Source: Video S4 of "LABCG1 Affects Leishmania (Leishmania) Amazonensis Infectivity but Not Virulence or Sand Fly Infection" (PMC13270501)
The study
The authors used CRISPR-Cas9 to knock out the gene for the ABC transporter LABCG1 in the PH8 strain of Leishmania (Leishmania) amazonensis, made an add-back line that re-expresses it, and compared wild type (WT), Cas9-expressing parent, knockout (KO) and add-back (AB) parasites in culture, macrophages, mice and sand flies.

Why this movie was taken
It is one of four videos, listed as anterior midguts of infected sand flies with each parasite line. Female Lutzomyia longipalpis were fed through a chick membrane on rabbit blood containing promastigotes (5 × 10^6/mL); midguts were dissected in PBS 7 days later and filmed by phase contrast at 400×. No fluorescent marker is described. Single panel. Which line is shown is not labelled; by file and figure order (WT, Cas9, KO, AB) it may be AB, but this is unsure. The printed scale bar reads 200 pixel; no physical length, clock or frame interval is given.

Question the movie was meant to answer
What does the infection in the anterior midgut look like with this parasite line, and how do the parasites there behave?

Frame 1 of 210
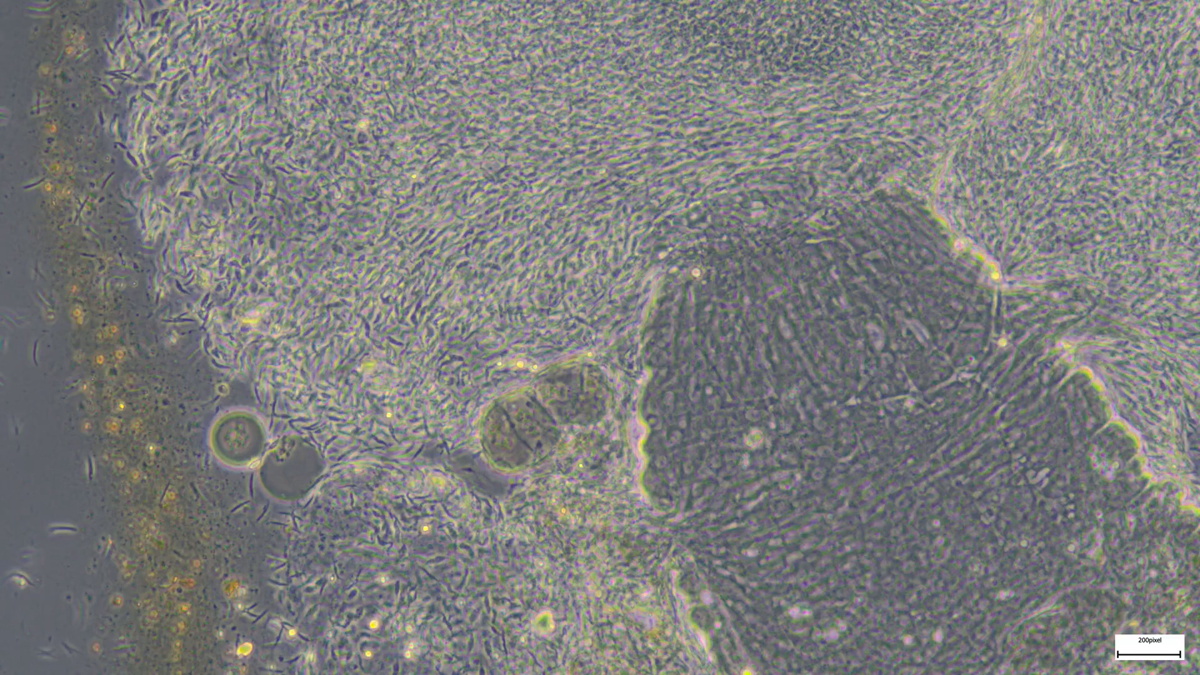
In this preparation, Leishmania amazonensis promastigotes crowd in and around the opened anterior midgut of a sand fly seven days after an infected blood meal. Thousands of slender cells pack side by side and align into bands around a darker, striated structure with a scalloped edge, probably a stretch of gut. Its streaks fan together towards a narrow gap between two wall edges, as parasites or gut contents lined up to leave through a tear would, though one frame cannot exclude tissue folds. At the margin the swarm thins into individual promastigotes in the dissection fluid, beside a band of granular, refractile gut debris and rounded bodies that are probably vesicles or swollen host cells.

From other work, promastigotes escape the digested blood meal, multiply and migrate forward, pulled by a flagellum at the front end. Near the stomodeal valve they secrete a gel, some attach, and others become infective metacyclics (PMC2675784). The experiment asks whether the transporter LABCG1 matters for this colonization; this line may be the add-back, but is unlabelled.

The infection is already heavy, so this line has survived blood digestion and very likely multiplied. Body shape alone cannot stage these cells here, and one still cannot establish motility. The coming frames should test that.

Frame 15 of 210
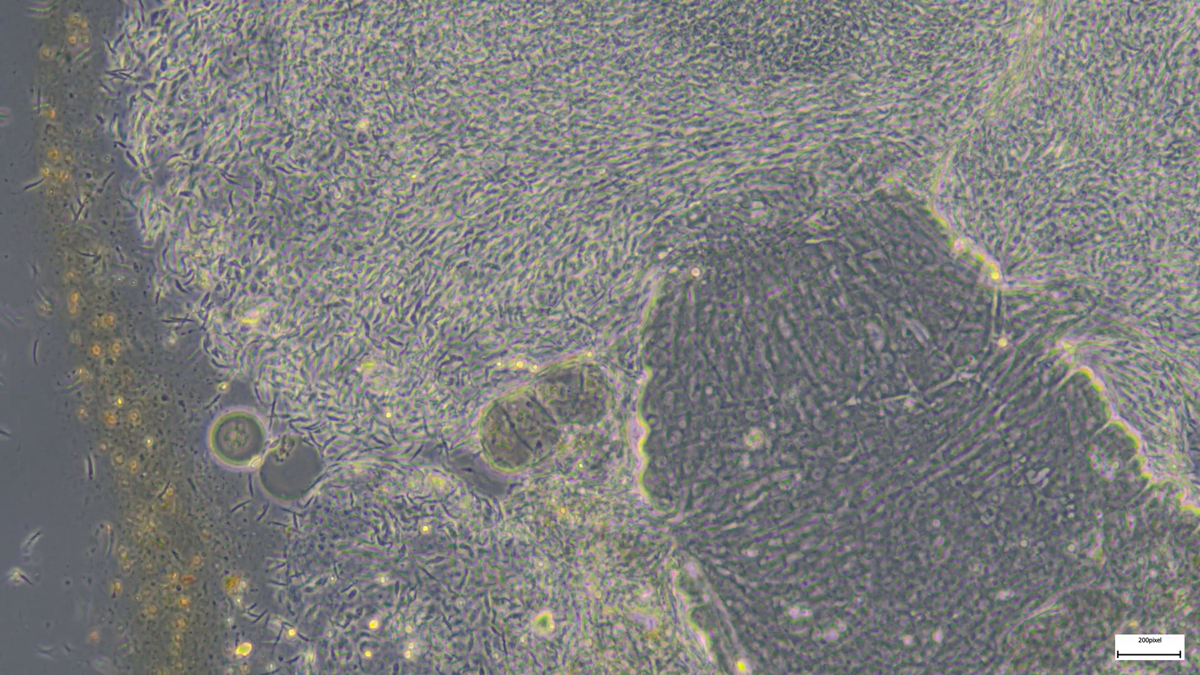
One loose promastigote swims under its own flagellum in the fluid beyond the debris band. It lies crosswise at the start, then travels about one body length outward while turning steadily to an oblique posture, at nearly a tenth of a body length per frame. It can be followed in every frame, and it moves several times faster than the gut debris, which creeps along the band by about a quarter of a body length. Weak drift is therefore present, but it cannot account for this cell.

A second, fainter promastigote farther out swings rapidly from side to side about one fixed end, every several frames. Its flagellum is evidently beating while something, probably contact with the glass, holds it. Other free cells, including the curved one near the band, stay still.

The packed parasites keep their arrangement, but those outside the gap in the gut wall shift outward very slightly while the wall itself does not. A bright point on the inner side of that wall slides towards the gap, so material may be leaking out of the gut there.

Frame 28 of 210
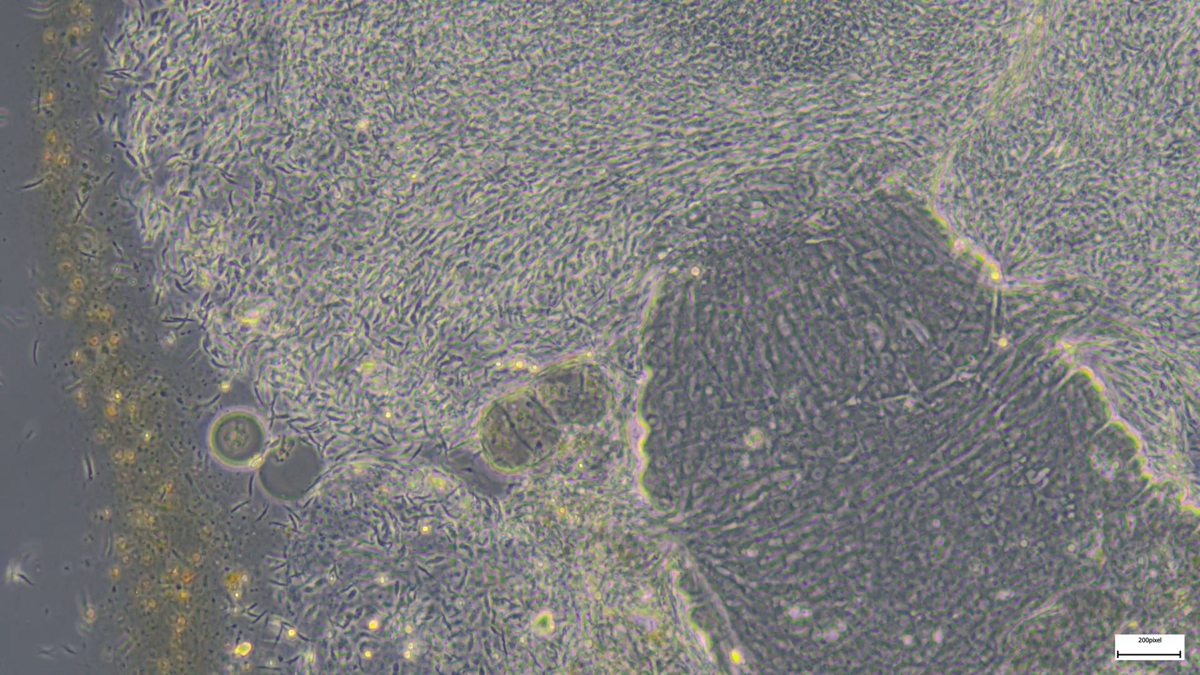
The loose promastigote keeps swimming along a curved path, turns from oblique to upright, and reaches a small refractile clump where a bent cell sits. It covers about one and a half body lengths, mostly against the direction in which debris creeps, so flagellar propulsion explains it and passive carriage does not. The bent cell and the curved cell by the band do not move.

The faint promastigote farther out still swings between its two extremes around one anchored end. Here, then, are three states among loose cells: free swimming, beating while held, and motionless.

The bright point advances another half body length along the inner side of the wall towards the gap, as it has from the start. The scalloped edge beside it stays fixed, which fits a particle carried by slow outflow better than a contracting wall. The packed parasites just outside the gap also creep away from it, by a small fraction of a body length, with no cells seen changing neighbours.

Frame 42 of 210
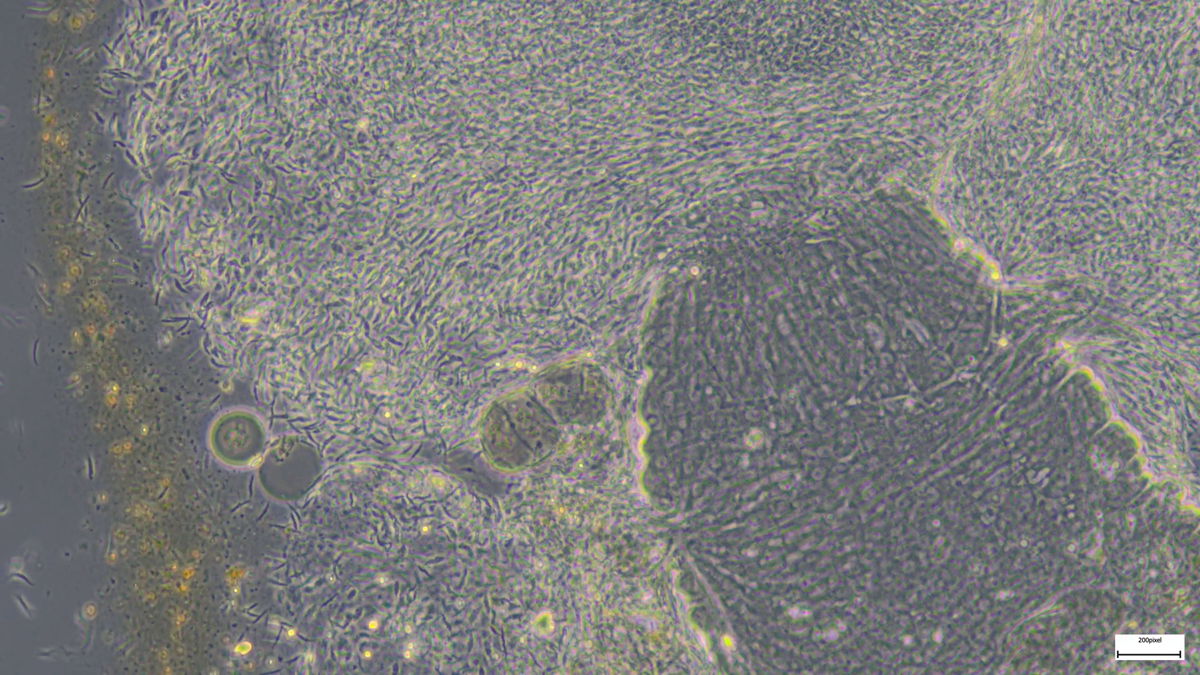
The swimming promastigote passes the refractile clump and comes out on its far side, so the contact was a passing one and not attachment. Its body overlaps the bent cell early in the interval, then clears it and begins to tilt back towards the debris band. The bent cell keeps its place and posture throughout, which means the swimmer neither dragged nor dislodged it. The path keeps curving the same way at an almost constant speed, as a cell with an asymmetric beat or a bent body would swim, or one circling close to the glass; the movie does not separate these.

Farther out, the anchored promastigote still swings about its fixed end, and the curved cell near the band stays still.

The bright point continues along the inner wall towards the gap, slightly faster than before, while the scalloped border stays fixed. Packed parasites outside the gap keep creeping outward as a body, without visible rearrangement. Slow outflow through the opening would explain both.

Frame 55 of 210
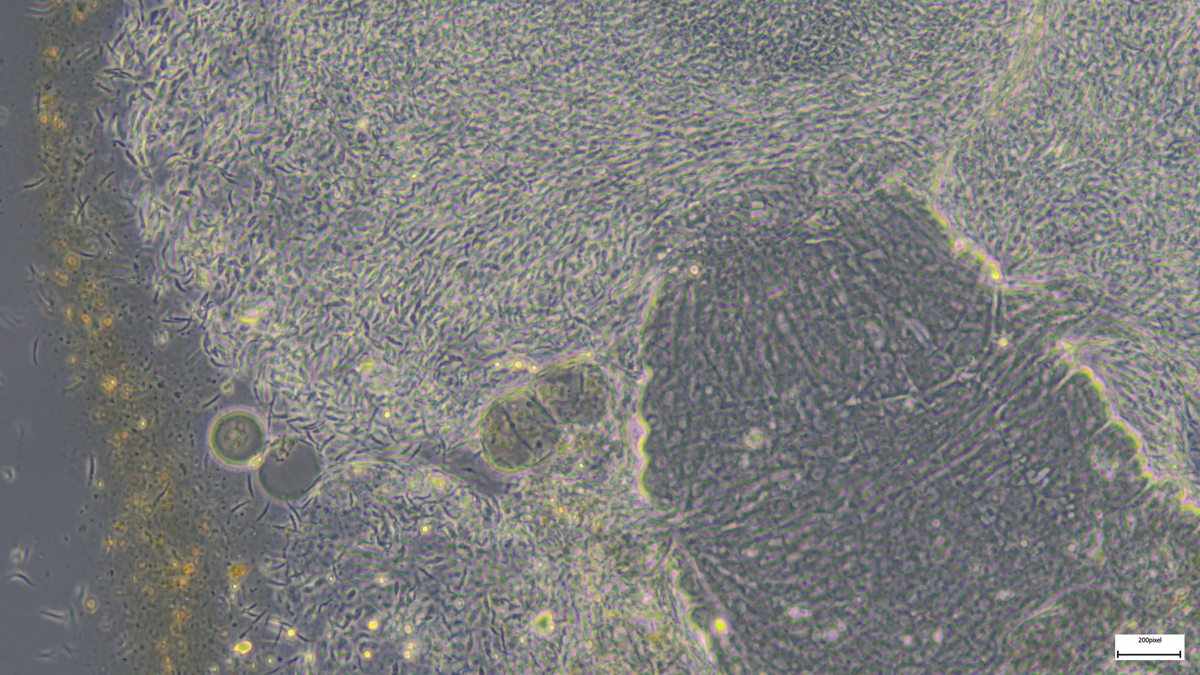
The swimming promastigote has now turned through about half a circle since the start and heads crosswise towards the debris band. It moves more than one body length in this interval, across the line of the debris creep, at the same speed as before. A tether to the clump is ruled out by the distance, and drift by the direction.

A bright oval body enters from the fluid beyond and also follows a curved path, at about the swimmer's speed and well above that of the debris. It is probably a second promastigote seen nearly end-on or at another depth, though its shape does not prove it. The anchored cell goes on swinging, and the curved cell by the band holds its place, so the loose parasites remain unequal in movement.

The bright point glides on along the inner wall towards the gap without reversing, as a carried particle would. The packed parasites keep their alignment but continue to creep outward from the gap, while the tissue stays put.

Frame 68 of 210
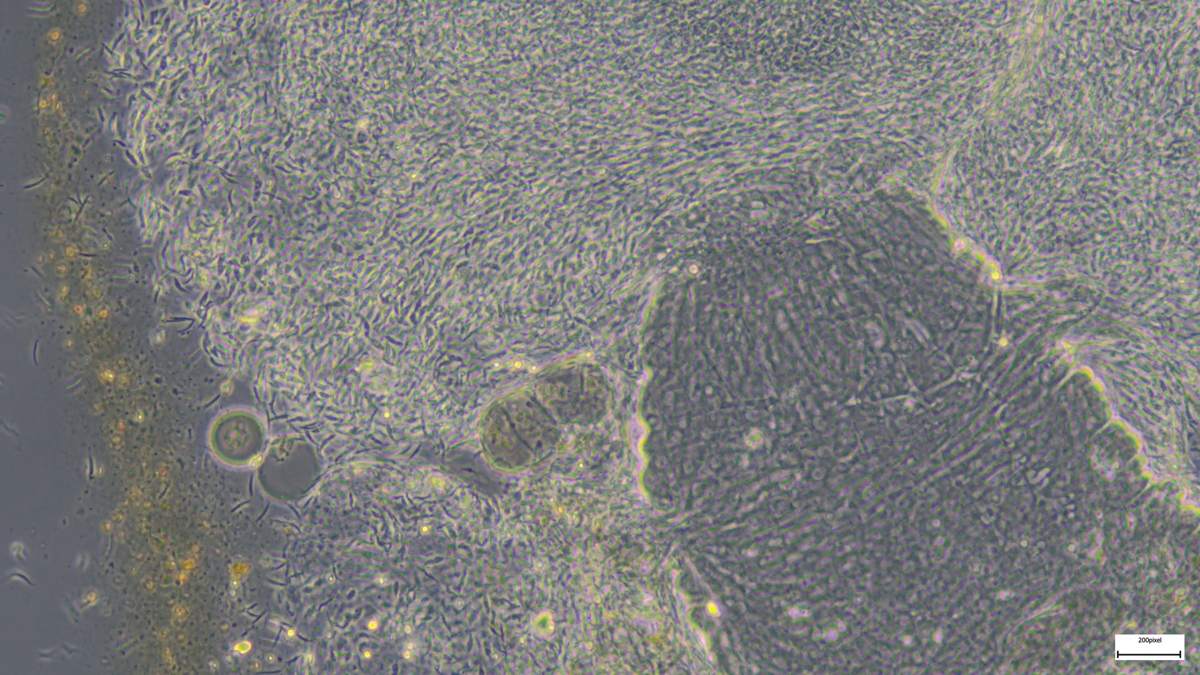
The swimming promastigote reaches a ring-shaped particle at the edge of the debris band, passes against it and curves back along the band. It covers more than a body length, while debris nearby drifts only about a quarter of one, so swimming still produces the largest movement among the loose cells. The particle does not stop the cell or get carried off by it.

The bright oval body in the outer fluid completes its own curve and leaves the view, as another circling swimmer would. A faint cell near the refractile clump turns in place through a large angle, probably because it is held at one end, while the bent cell beside it stays still.

Refractile debris creeps along the band at the same slow rate as before, so the drift is steady and weak. The bright point continues along the fixed wall towards the gap, and the packed parasites outside it again shift slightly outward. Carriage by outflow now fits both better than muscle contraction.

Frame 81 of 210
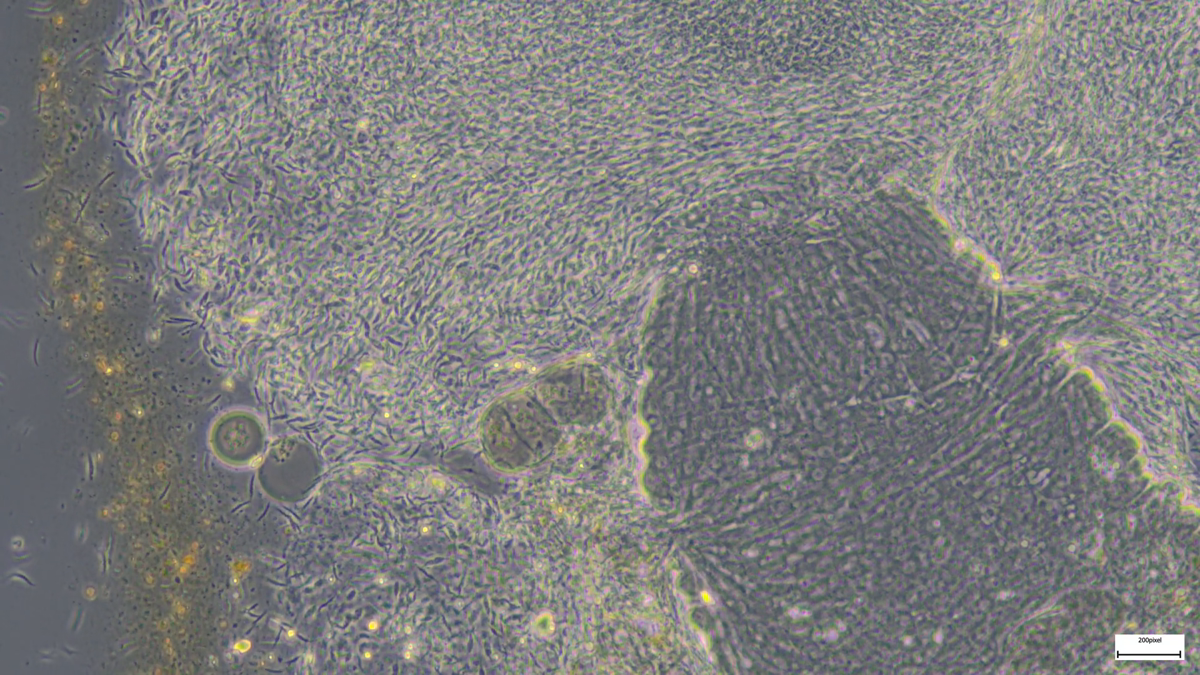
The swimming promastigote rounds the ring-shaped particle and now travels upright along the outer edge of the debris band, ending beside a stationary upright parasite. Its course here runs the same way as the drift, but it covers well over a body length while the debris beside it moves about a quarter, so the flow alone cannot carry it that far. It has turned through most of a circle since the start, always in the same sense.

The stationary upright cell and the curved cell farther along the band hold their places, probably stuck to the glass. In the outer fluid, the faint cell that appears and disappears near one spot is the anchored promastigote, swinging about a fixed end; it is beating, but not travelling.

The bright point slides farther along the inner wall towards the gap, and the wall shows no matching contraction. Packed parasites continue their slow outward creep with their alignment intact, and the two rounded bodies at the swarm's margin neither swell nor burst.

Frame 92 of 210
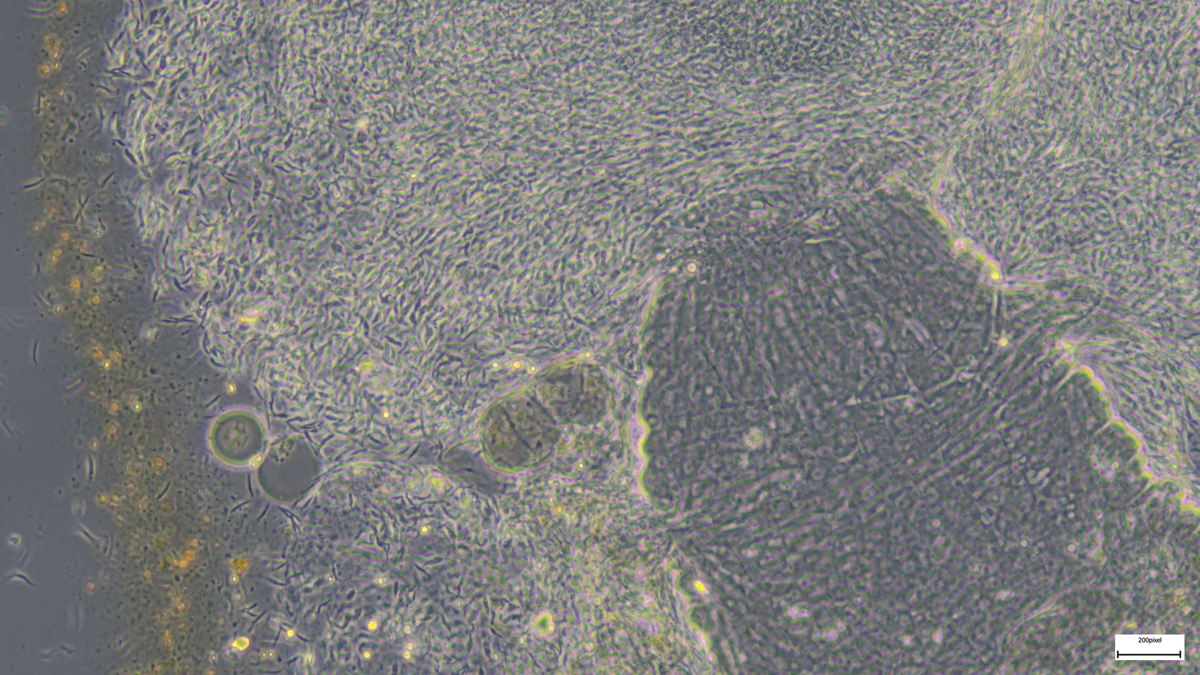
The swimming promastigote leaves the stationary upright parasite beside it and turns outward, away from the debris band. At the start the two lie almost parallel and touching; then the swimmer tilts and moves off by more than a body length, while its neighbour keeps its place and posture. Drift or shear would have moved both, so the swimmer's own flagellum must be turning it. A pair separating like this could be mistaken for division, but these cells only met in passing.

A faint cell near the refractile clump rotates slowly in place, and the bent cell there stays motionless. The anchored promastigote farther out keeps swinging.

Refractile debris creeps on along the band, and the bright point makes another advance along the inner wall towards the gap beside a fixed edge, which favours passive transport over contraction. The packed parasites outside the gap again shift outward by a small fraction of a body length; their alignment and the rounded bodies at their margin are unchanged.

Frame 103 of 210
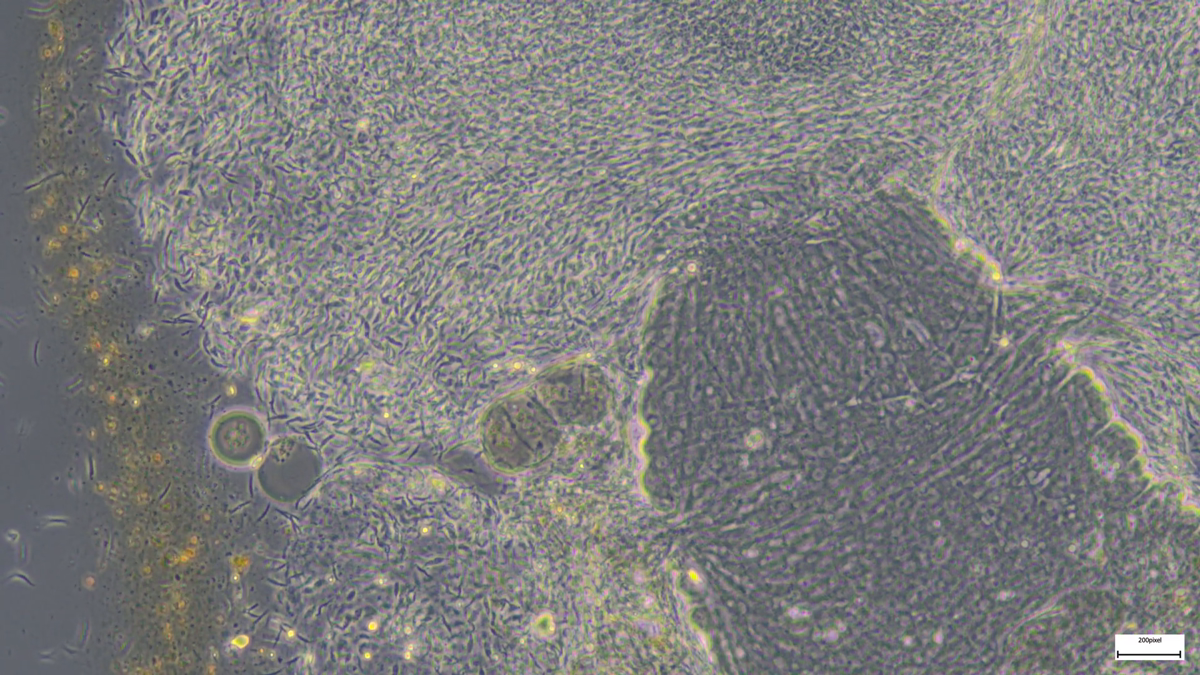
The swimming promastigote closes a loop: it ends lying crosswise in the outer fluid, almost at the place and in the posture it had at the beginning. One circuit has taken about 100 frames, is roughly three body lengths across and runs in one sense at a steady tenth of a body length per frame. It has moved with, across and against the drift, so it propels itself.

From other work, L. mexicana procyclic promastigotes follow corkscrew paths around a gently curving axis, whereas metacyclics make straight runs broken by sharp turns (PMC8238501). A flat circle fits neither well; a bent body, an uneven beat or the nearby glass could produce it, and it cannot stage the cell.

Higher along the band, one of two overlapping promastigotes swings to and fro, so the pair seems crossed at one moment and not the next. The curved cell stays still. The bright point moves on towards the gap, and the packed parasites keep creeping outward.

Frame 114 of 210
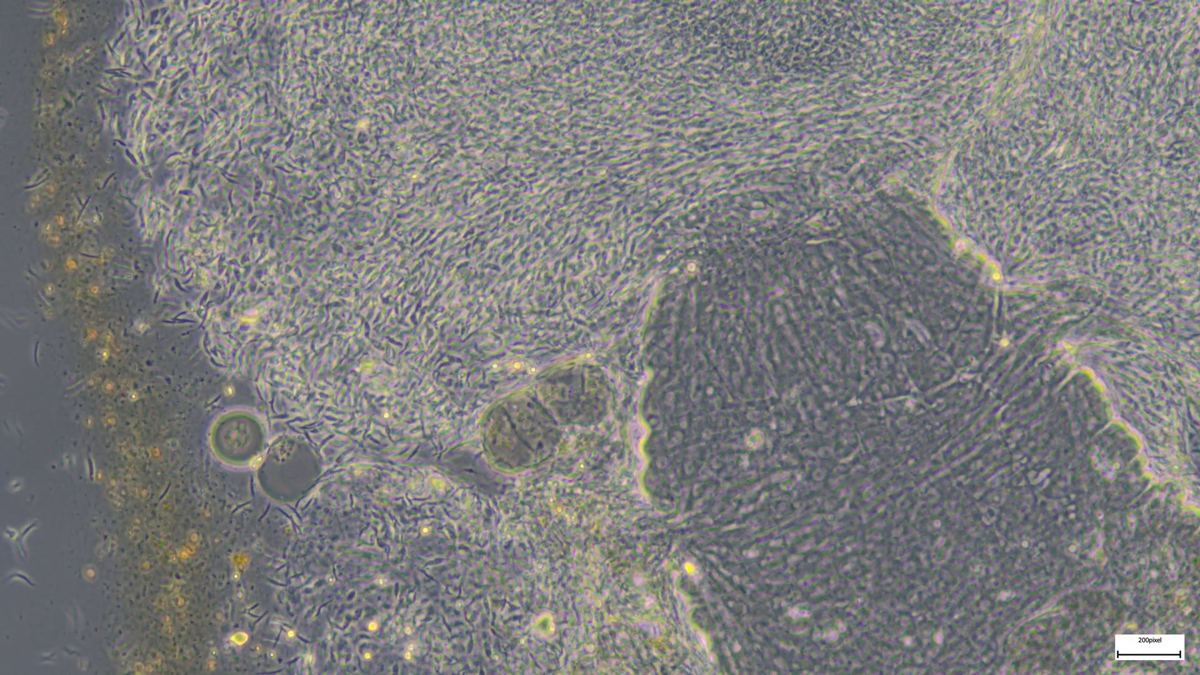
The swimming promastigote starts a second circuit along nearly the same course. It moves about one body length outward, tilts, and ends beside a faint cell near the refractile clump, so the two bodies form a V. The faint cell was already there, turning in place, so this is a meeting and not a dividing pair.

A bright oval body enters from the outer fluid and curves inward at the swimmer's speed, roughly three times that of nearby particles. It is not the refractile clump, which still lies by the faint cell. It is probably another circling promastigote, since a similar body crossed the same region earlier.

The curved cell by the band holds its place and posture, and debris creeps past it as before. The bright point creeps farther along the inner wall towards the gap beside a fixed edge. The packed parasites outside the gap shift outward slightly again, keeping their alignment, and the rounded bodies are unchanged.

